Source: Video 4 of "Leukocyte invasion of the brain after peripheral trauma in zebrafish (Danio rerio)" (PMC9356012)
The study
The authors cut off the tip of the tail of zebrafish larvae at 3 days post-fertilization, as a model of peripheral trauma, and use live imaging and genetics to ask how leukocytes in and around the brain behave afterwards and what part inflammatory signalling plays.

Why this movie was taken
It is one of a set comparing larvae with and without tail injury, in normal and il1b mutant fish. By the supplement's list, this one is an il1b mutant larva with tail injury. The mutation (made with TALENs) disrupts il1b, which encodes the proinflammatory cytokine interleukin-1 beta. The live, anaesthetised larva is mounted in agarose and its head is filmed by time-lapse light-sheet microscopy at 4 days post-fertilization, 1 day after injury. Single panel. kdrl:GFP marks endothelial cells of blood vessels (whitish green); coro1a:DsRed marks leukocytes (magenta). The authors added a red arrow for active leukocytes. No clock or scale bar is visible in the frames supplied; the frame interval is not given.

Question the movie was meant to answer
In an injured il1b mutant larva, where are the leukocytes in the head, which ones move, and how do their paths relate to the vessels and the brain?

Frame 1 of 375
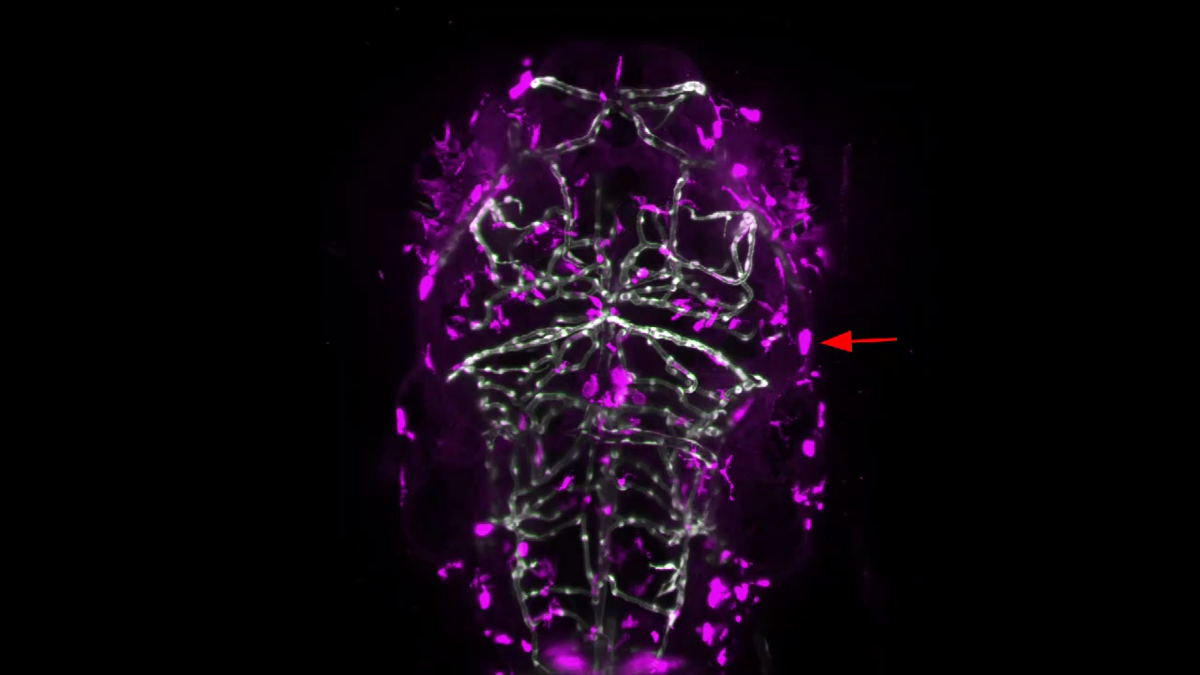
The larva's head, seen from above with the snout at the top, holds two systems that meet at the brain surface: a vascular network and a population of patrolling immune cells. Endothelial cells carrying kdrl:GFP outline tubes over the forebrain and midbrain, the paired veins that diverge from the midline at the midbrain–hindbrain boundary, and the ladder-like hindbrain vessels. coro1a:DsRed labels leukocytes broadly, so macrophages, neutrophils and microglia must be guessed from shape, place and behaviour. Normally, microglia survey the brain tissue while other leukocytes circulate or crawl through surrounding tissues. Tissue damage can mobilise them, partly through interleukin-1 beta; this larva lacks functional il1b throughout its body, so the movie asks what leukocyte behaviour in the head persists without that signal a day after tail amputation.

At the start, leukocytes are plentiful despite the mutation. Branched or elongated cells cluster around the eyes, smaller ones lie among the midbrain vessels, where some are probably microglia, and compact cells line the flanks of the head and hindbrain. The arrowed cell is compact and elongated, at the head's lateral margin behind the eye, away from the labelled brain vessels. Overlap in this apparently projected view does not prove vessel contact, and one frame cannot show which cells move.

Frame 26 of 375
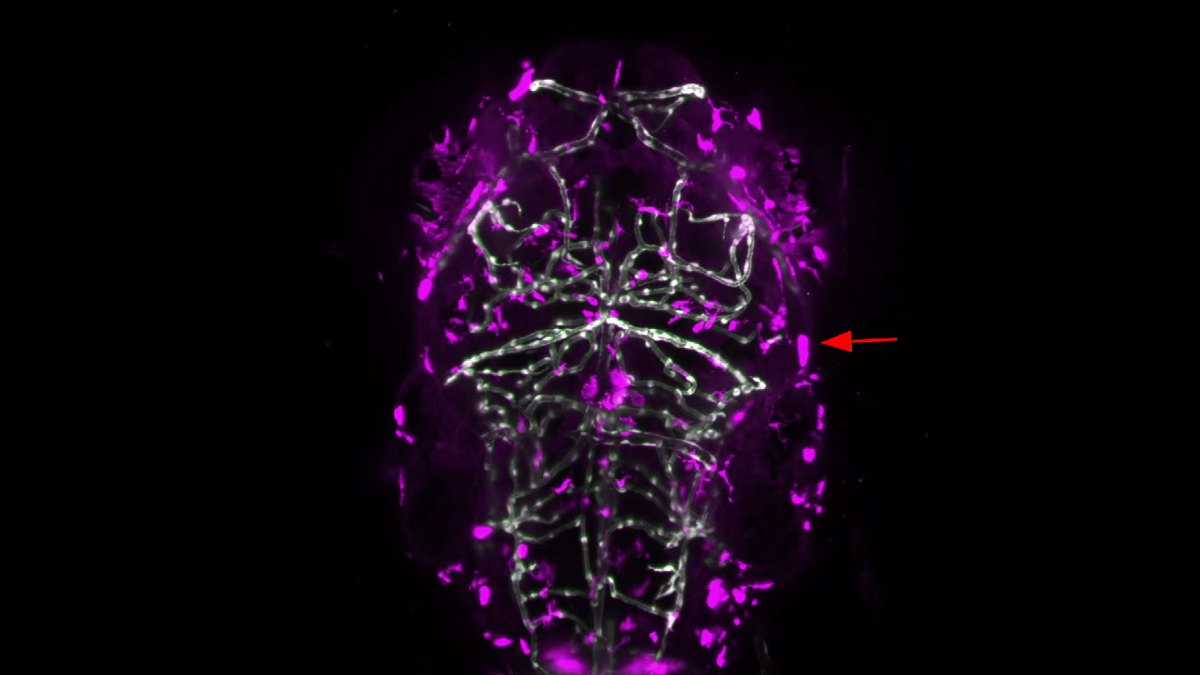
Without il1b, some peripheral leukocytes still polarise and crawl, while most cells in and over the brain stay near their starting places. The arrowed cell becomes longer and narrower along the head margin: its tailward end pushes forward by over a third of its starting length, the snoutward end follows by less than half as much, and the centre moves about a quarter of a length, more than the small drift of the whole head explains. This is probably actin-driven extension of a tailward front at the start of migration. On the opposite flank, an elongated leukocyte draws clear of a neighbour just behind it by slipping the other way, toward the snout.

A clear rearrangement also occurs beside the front of the eye. Two leukocyte bodies that overlapped or touched draw apart, one becoming more branched and the other more compact, while a neighbour nearer the snout changes from a broad to an upright wedge. They could be separate cells parting, or one stretched cell whose link has left the imaged depth. The midbrain leukocytes make only small shape changes, and the large midline cluster behind the midbrain veins stays put. The vessel pattern is unchanged, and no cell visibly enters the brain.

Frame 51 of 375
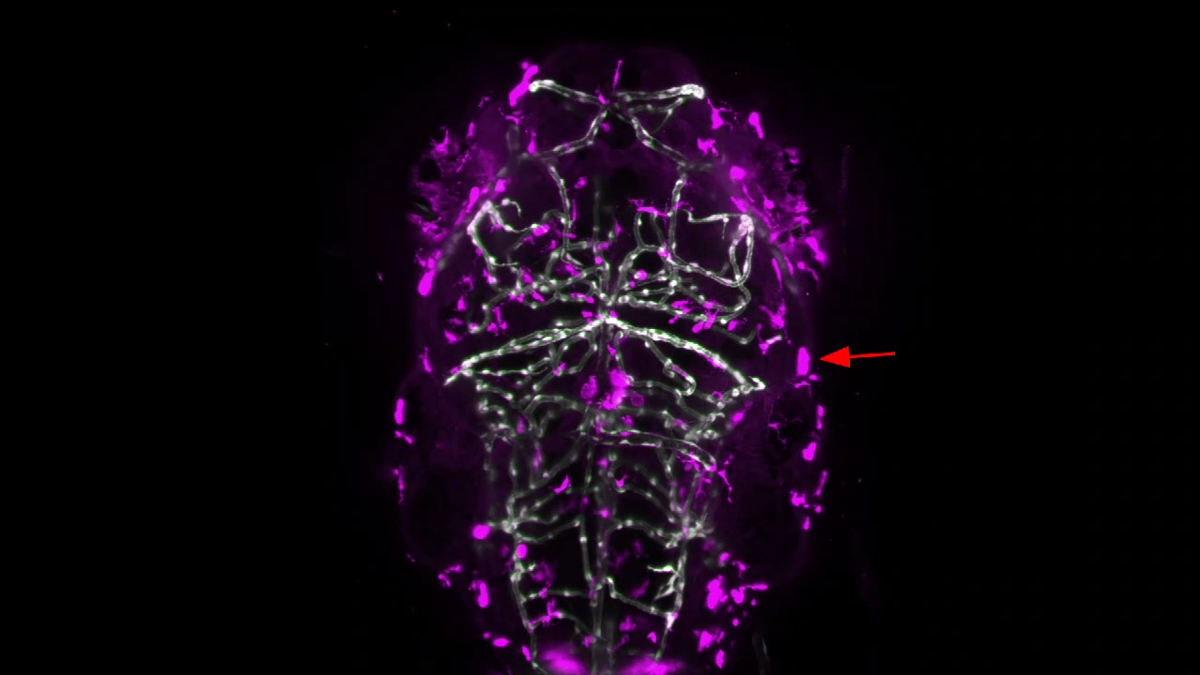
The arrowed leukocyte turns its earlier stretching into net movement, so without il1b a peripheral cell can still polarise and crawl. Its body shifts tailward along the head margin by about a third to half of its own length, while the nearby vessels stay in place. The rear advances slightly further than the front, so the cell ends shorter and broader. This supports the earlier reading of migration and fits a cycle of front extension followed by rear retraction, probably driven by actin and myosin. The held frames prevent a reading of its speed between steps. The cell remains lateral to the labelled brain vessels, with no turn toward the brain.

Other peripheral leukocytes move or stretch too. The opposite-flank cell keeps slipping snoutward, against the arrowed cell's direction. Farther back on the arrowed flank, a slender leukocyte beside the ear region reaches snoutward, a rounded cell ahead of it elongates, and one at the outer rim of the eye spreads. At the front of the head opposite the arrow, a long body lengthens past the end of the foremost vessel, and on the arrowed side the upright wedge tapers tailward. The leukocytes among the midbrain vessels and in the midline cluster hold their positions, so net movement is still mainly peripheral.

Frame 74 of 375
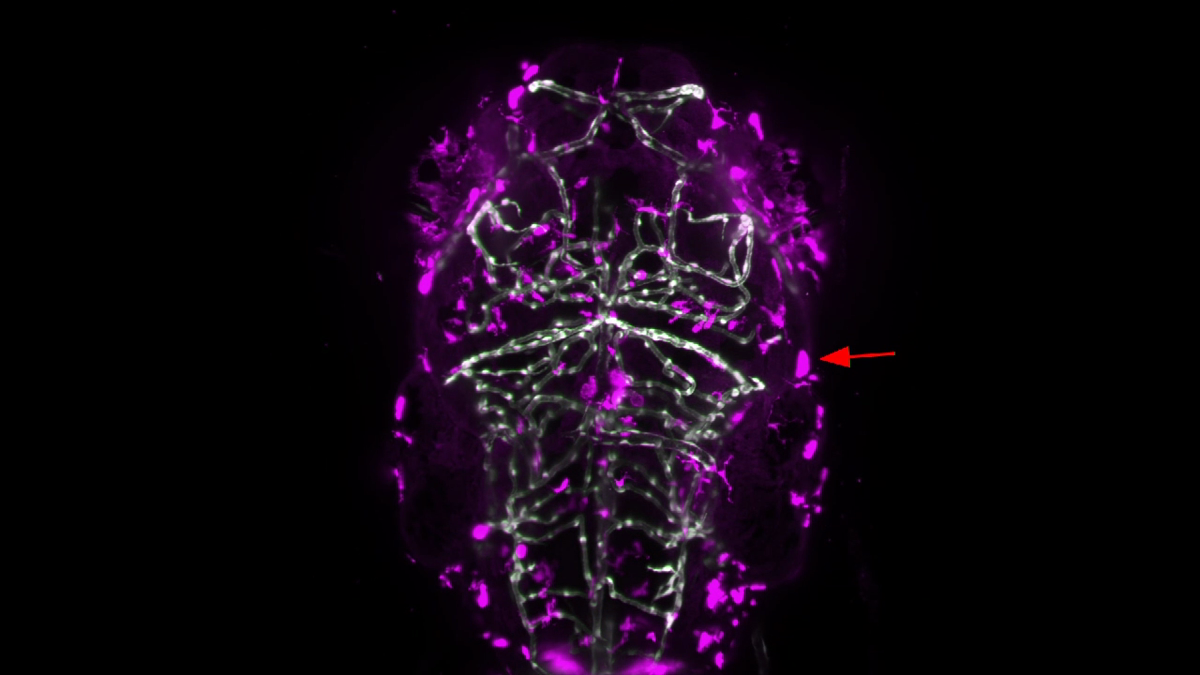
Away from the brain, leukocytes keep remodelling without il1b, and the strongest change is now at the front of the head, on the side opposite the arrowed cell. There, a long leukocyte body beside the outer end of the foremost labelled vessel gives way to a small body toward the snout and a larger, compact one toward the eye. This happens in one step, so the intermediate shapes are missing. Two touching cells probably crawled apart or contracted, but a single stretched cell with a thinned link, or a division, is also possible. Closeness to the vessel in projection does not show exit from the blood.

The arrowed cell advances only slightly tailward. Its body becomes a teardrop, narrow toward the snout and broader toward the tail, which fits a leading end spreading tailward while the rear tapers. Leukocytes among the midbrain vessels and in the midline cluster stay in place, and none visibly moves from the periphery into the brain.

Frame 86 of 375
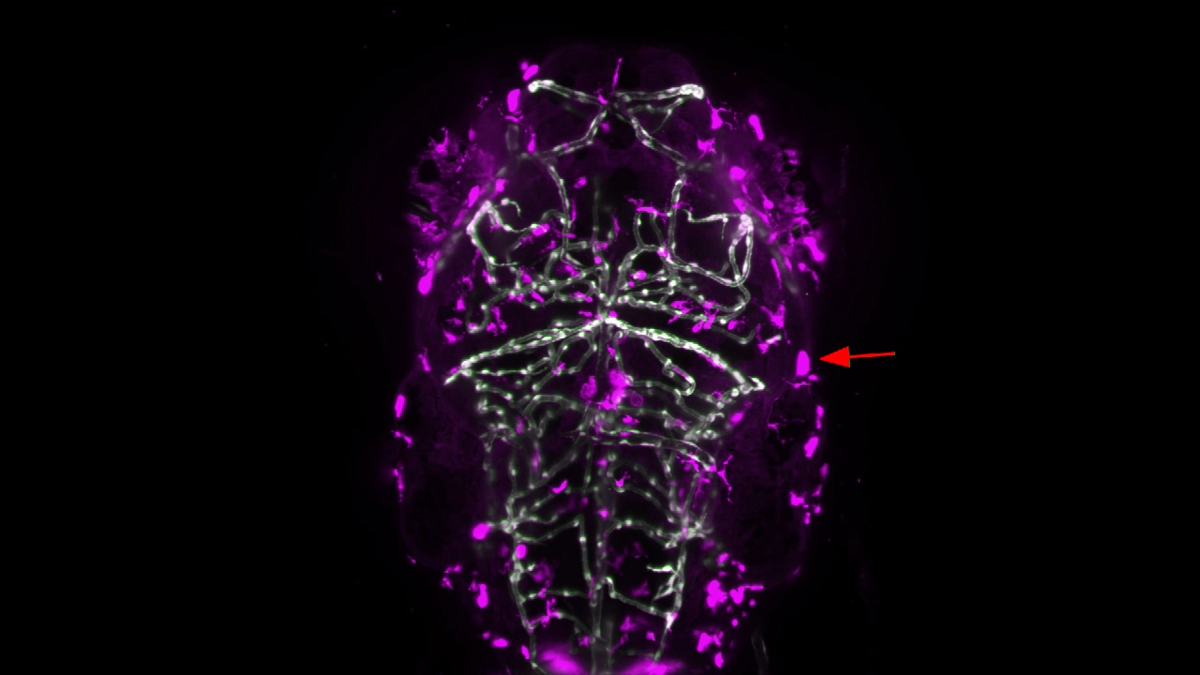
Most leukocytes in this il1b mutant hold position over this short interval, but on the arrowed flank a slender one sets off. Beside the ear region, the narrow body that had been reaching snoutward gives up its thin link and becomes a compact profile ahead of a small remnant. Either a cell has crawled out of a group there, or a stretched cell has pulled its mass forward along a link now too thin to see. It heads toward the larger cell in front of it, along the outer margin of the head and away from the labelled vessels.

At the front of the head opposite the arrow, the compact cell that had separated earlier becomes more upright, above a thin curved element that could be a process or a neighbour. On the arrowed side, the tapered cell in front of the eye creeps only slightly tailward, narrow end first, probably led by a weak actin-driven protrusion.

The arrowed cell keeps its teardrop shape and hardly advances, so its tailward crawl has slowed or paused. Among the midbrain vessels, possible microglia change only their fine outlines, and the midline cluster stays in place. No leukocyte visibly enters the brain.

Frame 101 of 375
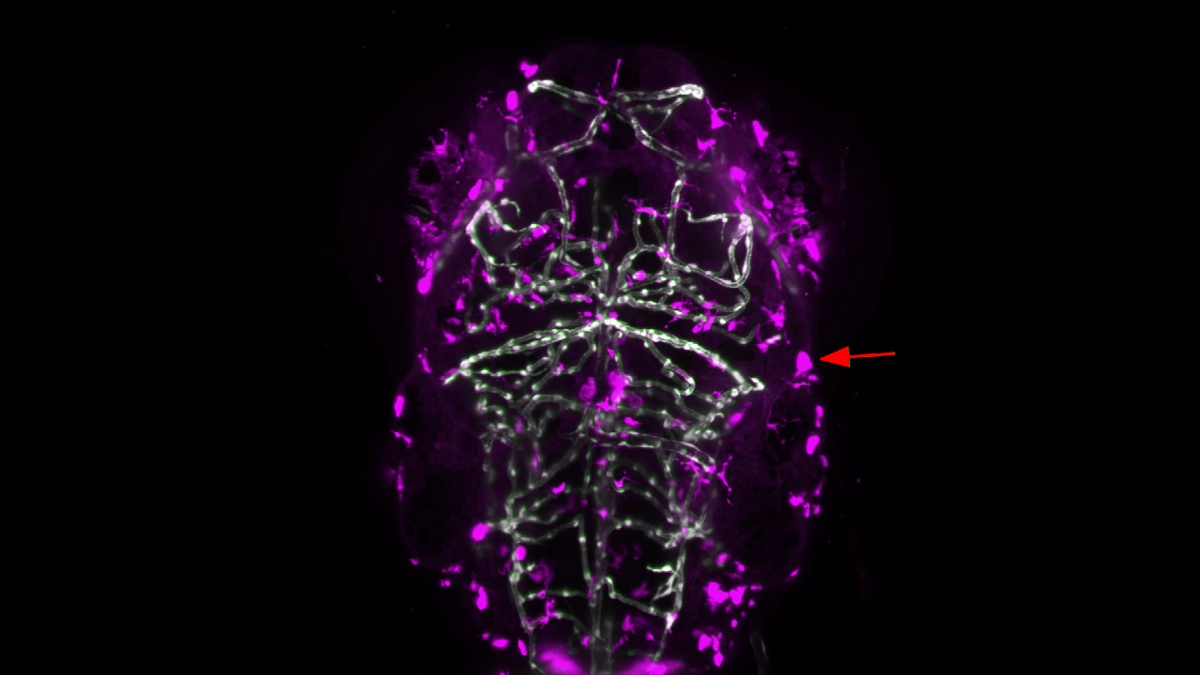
The arrowed leukocyte appears to have switched from crawling to spreading on the spot. Its upright body becomes shorter and broader, with a widened tailward base, while its centre barely moves. Probably the rear has contracted and the tailward edge flattened, so without il1b the cell still reshapes even when it makes no headway. A thin-armed neighbour just behind it now lies closer, but contact cannot be judged in projection.

Other cells travel further. The slender leukocyte beside the ear region on the same flank crawls snoutward by most of its compact length, toward the larger cell ahead, and a small cell farther back also moves snoutward into a flank group. A rod-shaped leukocyte in front of the eye, the former wedge, shifts tailward by about a fifth of its length and bulges at the side, while the adjacent vessels stay fixed, consistent with slow crawling through peripheral tissue. Near the back of the ear region, a thin profile brightens at the head's outer edge, probably a cell arriving or coming into the imaged depth.

Among the midbrain vessels, possible microglia alter only fine processes, and the midline cluster stays put. Travel therefore remains short and peripheral, with no visible entry into the brain.

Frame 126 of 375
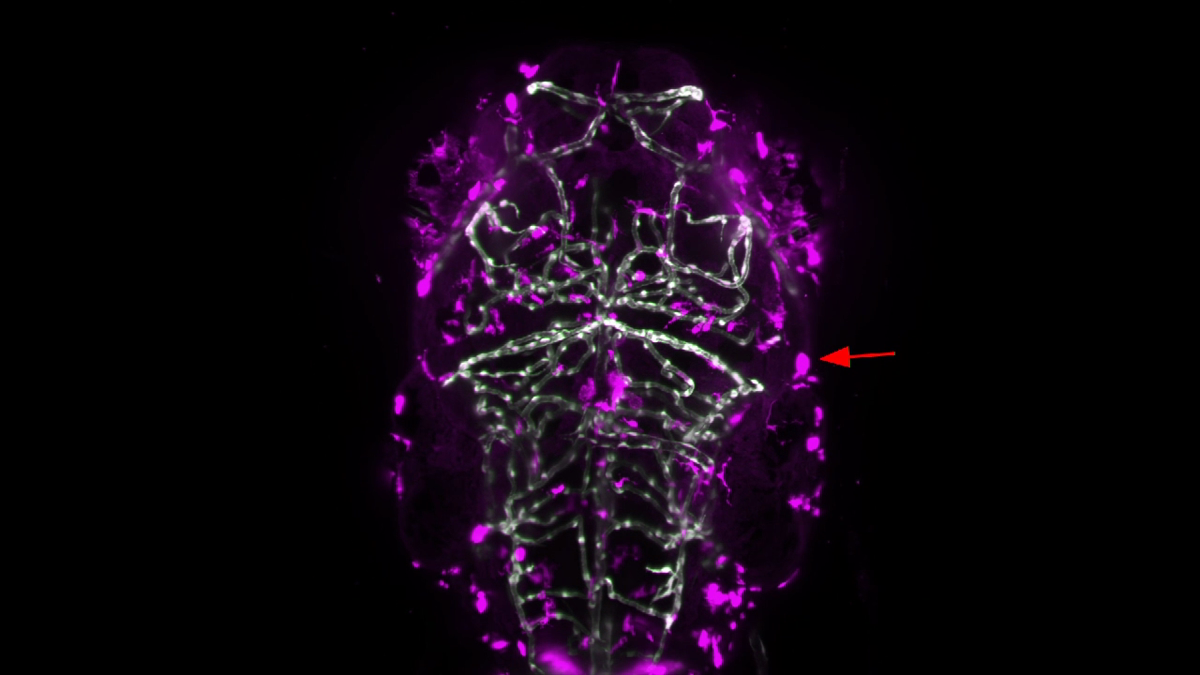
Without il1b, the rod-shaped leukocyte in front of the eye picks up pace: it narrows, turns more upright and shifts tailward by about two-fifths of its length against unmoving vessels, its largest advance so far. It shows that a peripheral cell can hold one direction for a while, probably with a stable front and repeated rear retraction. The slender cell beside the ear region also completes its path, reaching the rear edge of the larger flank cell, where the two outlines now touch in projection.

The arrowed leukocyte's spreading proves temporary. It draws in its widened tailward base and becomes a smooth, upright oval without advancing. Probably the flattened edge failed to hold and actomyosin tension pulled it back, so the cell cycles between spreading and rounding. The neighbour just behind it stays close, but shows no clear sign of joining it.

At the opposite front of the head, the compact leukocyte now tapers toward the curved element behind it, so a process of the same cell or touching neighbours remain possible. The thin profile behind the ear region lengthens inward along the head's edge. Leukocytes among the midbrain vessels and in the midline cluster hold their places, and none visibly crosses from the periphery into the brain.

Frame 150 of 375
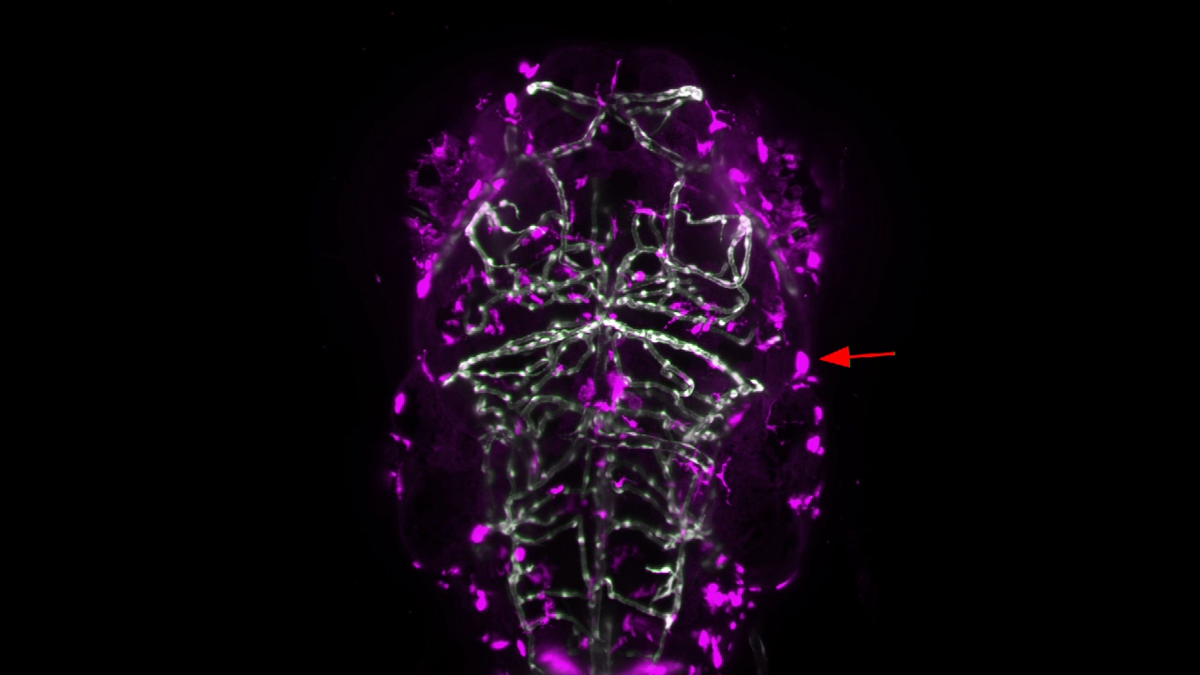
The arrowed leukocyte stays polarisable but makes no real headway. From its smooth oval it draws its snoutward end into a taper while its broader body remains in place, returning toward the earlier teardrop. Without il1b, it probably still runs cycles of cortical contraction and protrusion, but these do not add up to a sustained crawl. The snoutward taper could be a weak new protrusion or simply the narrowed rear, so shape alone does not reveal its next direction.

The rod-shaped leukocyte in front of the eye on that side slips a little further tailward against fixed vessels, making it one of the few cells with a consistent path. Farther back, a leukocyte at the rear rim of the same eye becomes more compact. The rounded cell on the flank gains a bump at its rear edge because the slender cell that travelled up behind it now lies against it; this could be cell contact or only overlap. Behind the ear region, the thin profile at the head's edge brightens and moves a little inward.

Possible microglia among the midbrain vessels and the midline cluster keep their places. Travel is still mostly short and peripheral, with no visible entry into the brain.

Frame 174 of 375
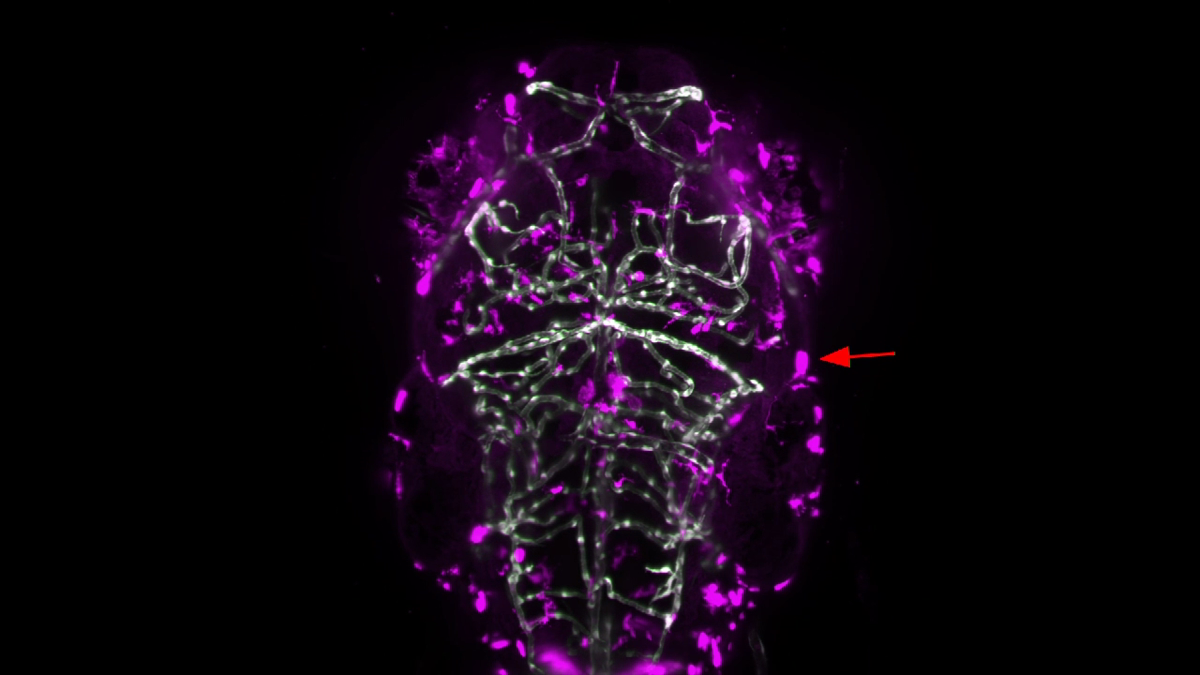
A probable microglia now changes inside the midbrain network on the side opposite the arrow: a compact body beside a vessel loses its smooth outline and puts out thick arms toward the midline and tailward. This change from rounded to branched form, probably actin-driven surveillance or the start of a move, is the first strong remodelling of a cell within the brain outline in this mutant.

The arrowed leukocyte redistributes its body without crawling away. The snoutward taper fills out and the broader part narrows, leaving a straight, blunt-ended column. Cytoplasm has probably flowed into the tapered end as the cortex tightened around the rest, which slightly favours the earlier reading of that taper as a weak protrusion.

On the same side, the branched leukocyte at the front of the head spreads its arms more widely. The rod-shaped cell in front of the eye bulges tailward and still advances by about a quarter of its length, so its crawl continues. A cell at the rear rim of that eye shifts slightly tailward. On the opposite flank, an oval leukocyte stretches into a rod, and the thin profile behind the ear region on the arrowed side thickens into a short rod. The midline cluster stays in place, and no cell visibly enters the brain.

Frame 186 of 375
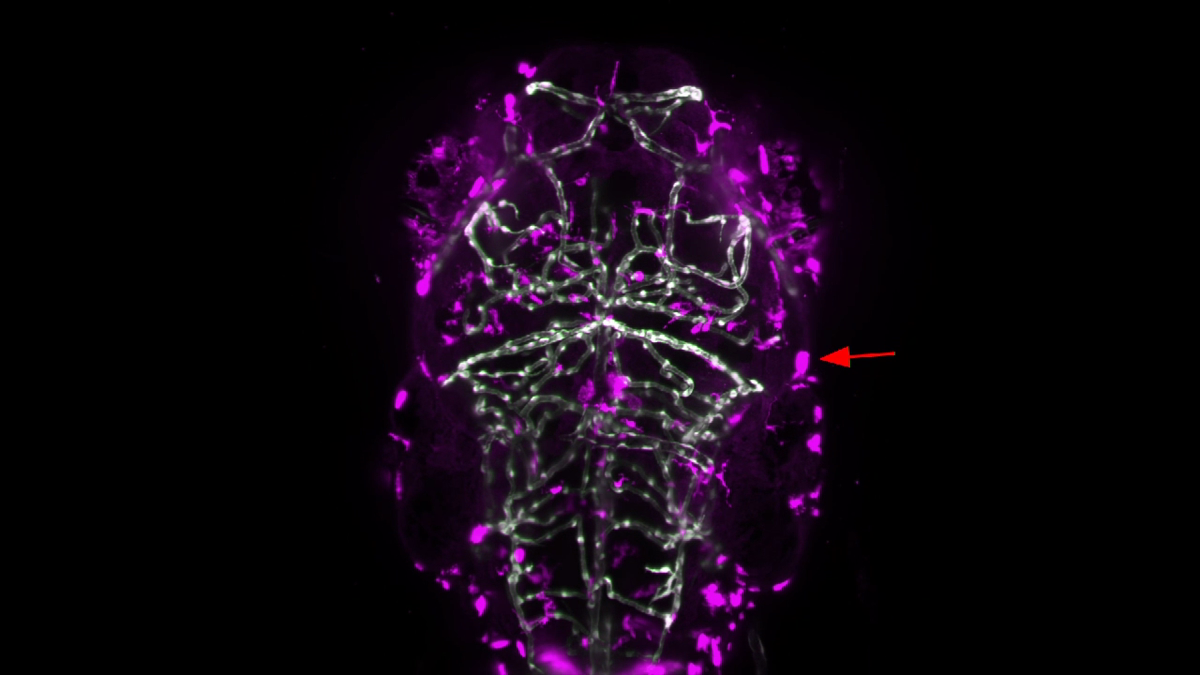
Without il1b, the rod-shaped leukocyte in front of the eye on the arrowed side stretches forward. Its tailward end advances by about a fifth of its length while its snoutward end barely moves, leaving a slim, straight rod. This is probably the extension half of a crawling cycle, with the rear still attached. The arrowed leukocyte narrows and tilts slightly at its tailward end while its snoutward part stays broad. This fits cytoplasm continuing to shift toward the snout, but the cell has not advanced. On the opposite flank, the leukocyte that had stretched into a rod shortens again.

Within the midbrain network opposite the arrow, the probable microglia that had put out thick arms opens further into a curved, two-lobed outline. It could be one cell reaching in two directions, or two overlapping cells coming apart. On the arrowed side, another probable microglia keeps its looped outline with only small changes; the loop may be wrapping material or holding a vacuole, although rearranged branches would project similarly. The midline cluster holds its place, and no leukocyte visibly enters the brain.

